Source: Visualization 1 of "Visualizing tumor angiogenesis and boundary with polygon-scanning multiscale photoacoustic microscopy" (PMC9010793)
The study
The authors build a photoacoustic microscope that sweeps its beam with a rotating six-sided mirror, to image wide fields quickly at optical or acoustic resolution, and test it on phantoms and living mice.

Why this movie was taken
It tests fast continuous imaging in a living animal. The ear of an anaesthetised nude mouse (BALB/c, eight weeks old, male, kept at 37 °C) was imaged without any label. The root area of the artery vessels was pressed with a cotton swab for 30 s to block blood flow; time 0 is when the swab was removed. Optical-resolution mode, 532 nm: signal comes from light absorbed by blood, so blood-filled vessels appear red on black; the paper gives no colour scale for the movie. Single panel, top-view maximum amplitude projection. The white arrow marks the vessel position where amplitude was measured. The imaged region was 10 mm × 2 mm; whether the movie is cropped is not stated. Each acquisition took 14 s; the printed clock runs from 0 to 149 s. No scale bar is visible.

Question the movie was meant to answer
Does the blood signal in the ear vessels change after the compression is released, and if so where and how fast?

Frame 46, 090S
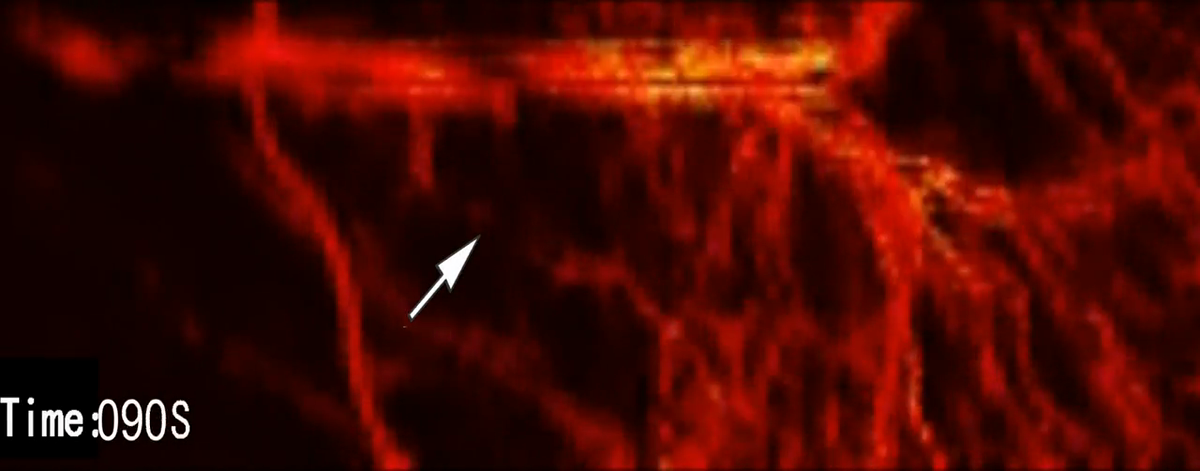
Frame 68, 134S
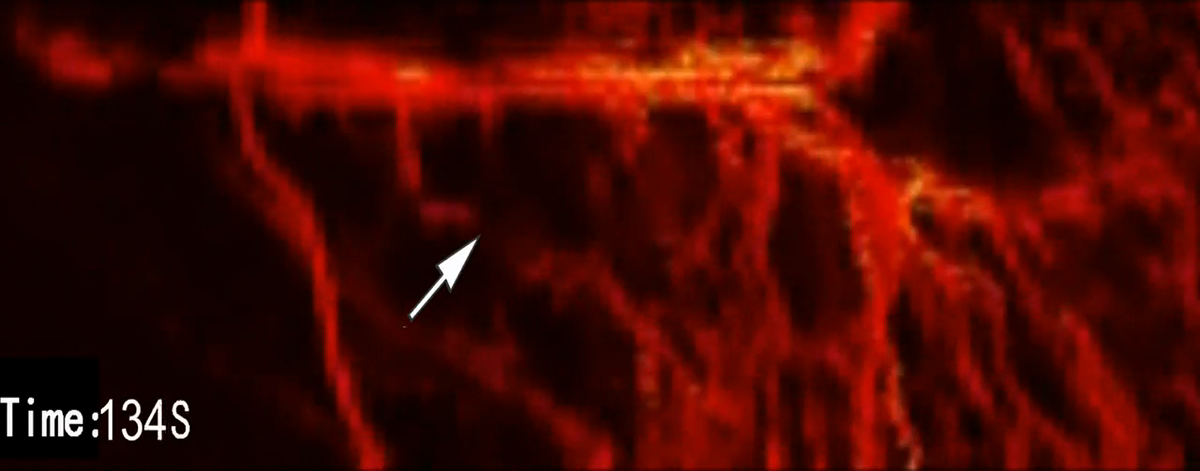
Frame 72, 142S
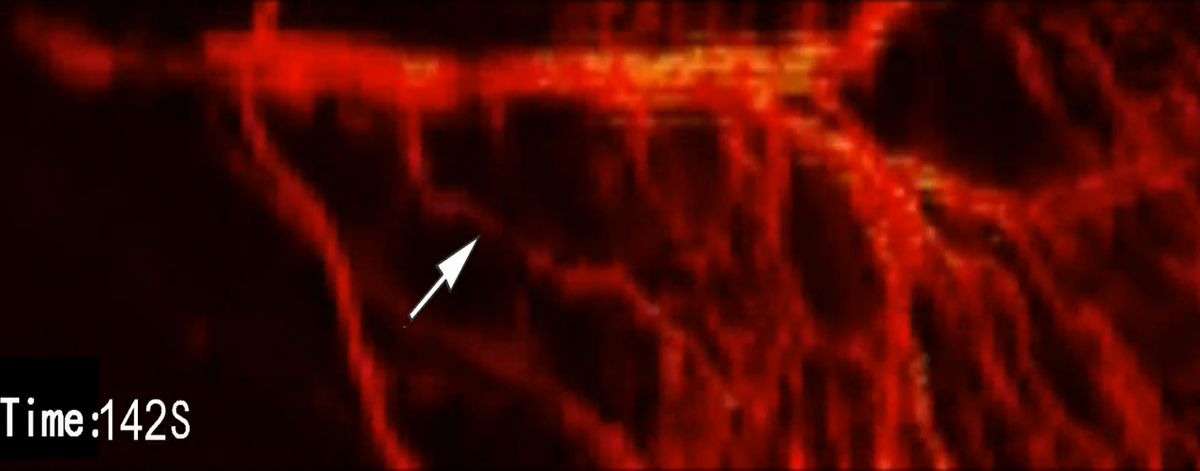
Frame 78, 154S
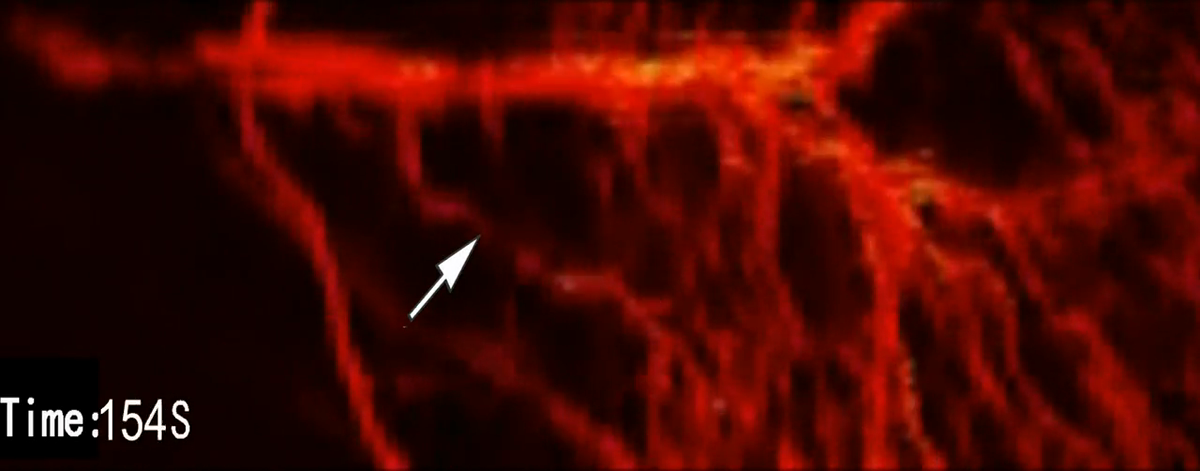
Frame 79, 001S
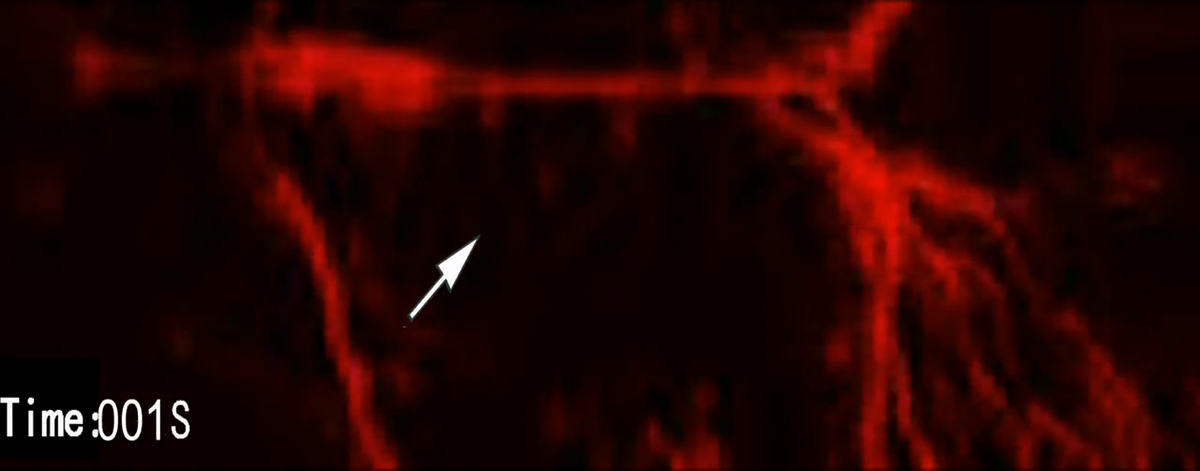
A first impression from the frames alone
A collateral-like link becomes visible from both ends and leaves a weak middle gap. Seen: the curved vessel appears at 060S on the network side. The hook is faint at 068S on the trunk-branch side, recurs from 098S and reaches the arrow tip at 126-132S and 142-154S. The two ends line up, but a short gap stays weak. Known: an anastomosis between two feeding territories can have little pressure difference along it, so its middle may reperfuse last. Inference: this is a pre-existing collateral at a watershed that fills from opposite ends well after the large vessels recover.

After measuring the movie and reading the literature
An ear vessel refills from both ends
After a mouse ear artery was squeezed and released, a thin vessel that had vanished came back from its two ends before its middle over about two minutes, which the authors already state; whether it is a true collateral joining two arterial territories cannot be told from the movie.

Whether this is a collateral cannot be tested here: there is no depth, flow direction, pre-compression image, second wavelength or second animal. What follows rests on one vessel path after one release.

When the swab was lifted, the trunk and its descending branch were visible while the skin between trunk and distal network was dark. Over the next two and a half minutes a hooked line grew from a short side branch of the trunk, and a curved line from the network reached towards it. This is real. The stub is bright by 8-16 s. The curve rises from 27 to 86 between 46 and 60 s, across one globally dim image. The hook lifts off background at 68 s and reaches 110; its tip appears near 126 s. The descending branch, which controls for display gain, stays near 170 apart from the dim image.

Outer parts tend to recover before inner ones. On the network side this is firm: a leg brightening as a whole matched the order in 0, 0 and 5 of 400 simulations at three levels. On the trunk side it is marginal: 39, 12 and 2 of 400, and 18-28 of 400 without the gap. Several measurements speak against a tidy pair of advancing fronts. The gap's half-time (101-104 s) precedes the hook tip's (123 s), a single shared course carries 90% of the variance, and the trunk-side order disappears at half-level without flank subtraction.

The middle stays weak. It stands above both flanks by more than 2 units in only the last 2 of 21 images, and then no more than about a tenth of displaced test paths do. A faint bridge is visible by eye, but one continuous lumen is not shown.

The simplest reading is one small vessel with two sources. Brain collaterals have near-zero flow because both ends are at similar pressure, which makes a last-recovering middle plausible. Two neighbouring vessels, a venule, or gradual relief of constriction remain open.

The core is not new. The paper says recovery "started from the two sides of the vessel", and Fig. 5 shows and plots that vessel. What is left is the timing along the path and the weak gap. Two cautions: the file is 21 images looped five times, more than 14 s per image allows, and the early rise in Fig. 5c is not matched beside the arrow in the movie.

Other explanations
Probabilities overlap, because vessel type and vessel continuity are separate questions.
1. Two fine vessels that end or dive near each other, each refilling from its own parent: about 0.3. For: weak gap, bridging not above the 90th percentile of controls by any useful margin. Against: alignment, faint late bridge.
2. A venule or capillary path rather than an arteriolar collateral: about 0.35. For: one wavelength; a swab can press veins too. Against: nothing decisive.
3. Gradual brightening of the whole path (relief of constriction, or rising red-cell content under one-way flow), dimmer parts crossing detection later: about 0.25. For: one shared course carries 90% of variance; trunk-side order is only marginal against it (12-39 of 400 at the 25 and 50% levels). Against: network-side order, 0-5 of 400.
4. Display gain: under 0.03. The 52 s image is dim everywhere, but the descending branch is otherwise steady.
5. Drift or scan jitter as the whole cause: under 0.05. Shifts up to about 12 px can alter the limbs' shape but not sustain brightening over ten images.
6. Arrow overlay: under 0.03. It is there from time 0, while the path beside its tip is at background to 74 s.

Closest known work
PMC9010793 (source; opened): same vessel, recovery from two sides stated. Left as new: only the timing along the path and the weak gap.
PMC6695737 (opened by passages; nearest outside paper): collaterals carry near-zero, to-and-fro flow because the pressure drop across them is small. Same principle as the proposed watershed; differs in tissue (flow data from mouse brain surface), and after ligation flow rises within 10-30 s; no refilling after release.
PMC6345695 (opened by passages): arcade arteriolar anastomoses in hamster muscle; anatomy and diameter rhythms, not refilling.
PMC8795216 (abstract only): both flow directions distal to a clot in patients.
PMC3295810 (abstract only): native collaterals vary between mouse strains including BALB/c, in brain.
Eight searches, read as titles and openings, showed no other photoacoustic report of two-ended refilling of an ear vessel; this is a limited search.

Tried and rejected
Whole-image gain as cause (descending branch steady). Arrow overlay (background early). Shared brightening: rejected for the network side, only marginally for the trunk side. Gap bridging against displaced paths: not significant. Robustness to flank choice, level and single images: mixed on the trunk side, including one reversal without flank subtraction. Later frames as repeats: loops. Matching Fig. 5c by the arrow: correlation 0.76, different course. Registration on the hook itself: locked by the fixed arrow, not used.

